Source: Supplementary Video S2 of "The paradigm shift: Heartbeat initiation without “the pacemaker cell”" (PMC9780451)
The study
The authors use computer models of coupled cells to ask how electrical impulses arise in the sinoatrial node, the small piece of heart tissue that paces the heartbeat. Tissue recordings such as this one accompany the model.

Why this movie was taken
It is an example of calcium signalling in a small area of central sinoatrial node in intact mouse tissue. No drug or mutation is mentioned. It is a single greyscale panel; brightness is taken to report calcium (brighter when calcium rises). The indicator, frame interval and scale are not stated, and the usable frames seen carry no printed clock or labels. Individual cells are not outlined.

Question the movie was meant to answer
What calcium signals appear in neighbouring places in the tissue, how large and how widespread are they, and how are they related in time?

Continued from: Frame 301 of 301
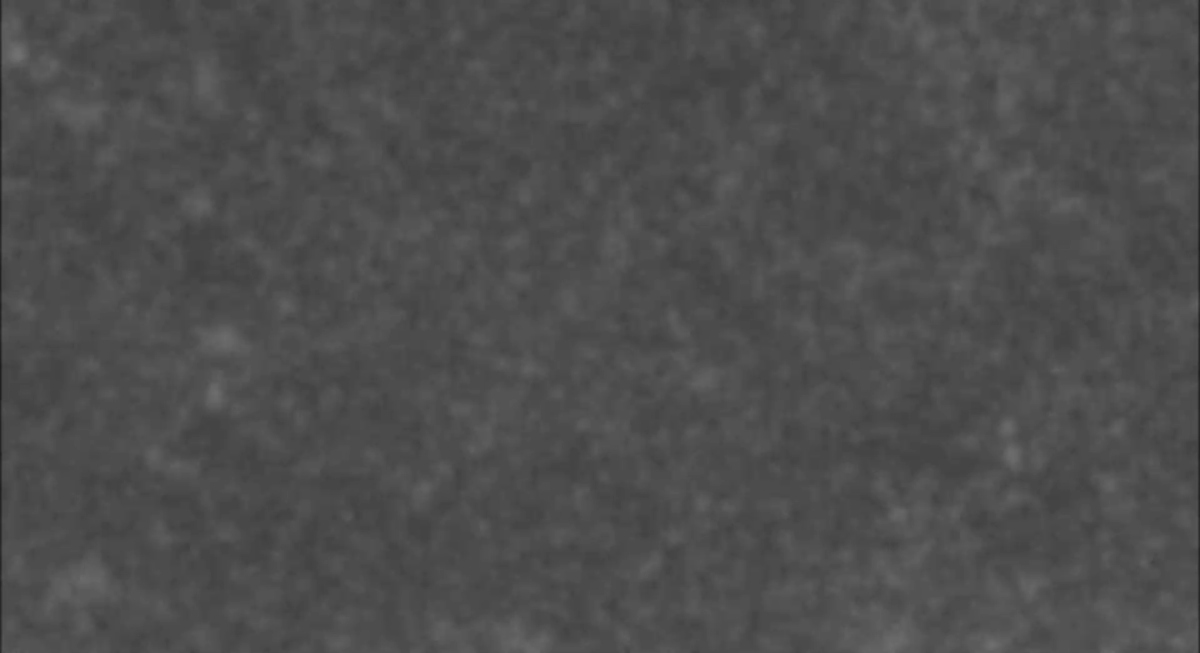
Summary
Sinoatrial pacemaker cells in other work combine diastolic ryanodine-receptor release, sodium-calcium exchange current and membrane channels to reach threshold; the action potential then triggers a larger calcium transient. Here, this patch of node started quiet (frame 1) and passed through five rounds of calcium signalling. Weak foci grew first, about 10 to 20 frames ahead: the centre did so in every round, with the lower right early in the first, the left early in the second to fourth, and the near end of a long band early in the last three (frames 34, 87, 144, 201, 254). The left streak, a spindle-shaped cell or pair, and the band then rose within about three frames of one another. The spindle fired near frames 34, 87, 144, 200 and 255, at intervals of 53 to 57 frames. Cells cleared calcium in place, probably through SERCA and the sodium-calcium exchanger, with the band's far part last (frames 106, 165, 217, 278). A small site at the field's edge kept a slower, separate rhythm. The movie ended with a new focus starting at the band's near end (frame 301). Loose electrical coupling or a shared input would explain the common rhythm; voltage was not recorded.

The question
Largely answered for timing. Neighbouring sites show three kinds of signal. The lower left streak, spindle and outer lower right stay flat or nearly so until the beat, then rise abruptly; the band does so too, apart from its near end in the last three rounds. The centre, inner lower right and upper left often release slowly beforehand; the centre reaches only about a third of the left streak's amplitude, most of it before the beat, and then holds it (frames 89, 147). The edge site peaks about every 64 to 73 frames, so it coincides with one beat and misses the others (frames 21, 90, 163, 230, 294). In other work, most node cells share a period while many fire at their own rates or show only local releases (PMC9091312). The strip above the band shows no response beyond what blur from its neighbours could give. No continuous wave links the strong sites (frames 254–258). Whether early foci cause the beat is not shown. Without a time scale, calibration, voltage or cell outlines, rate, absolute size and cell identity remain open.

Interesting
First, the beat stayed near 55 frames while the leading foci varied, and the spindle fired without any visible early release of its own. The rhythm may come from the network or from outside this field, with local releases reporting or assisting it. I am confident of the pattern over five rounds, not of the cause. Simultaneous voltage and calcium imaging over a wider area, with ryanodine-receptor or gap-junction block, would test this.

Second, the edge site oscillates at about 68 frames beside cells that beat at 55. It may be a weakly coupled cell or a local release site not captured by the beat. Its separate timing is clear; it is small and cut off, so its identity is not. Imaging beyond that edge would show it.

Third, the band's far part fell three to six frames after its near part in every round, beyond a step, although its rise lagged by only about one or two. Two end-to-end cells with different removal or release duration could explain it. I am sure of the decay lag, moderately sure of a border. Membrane staining and local decay measurements with SERCA or exchanger inhibition would help.

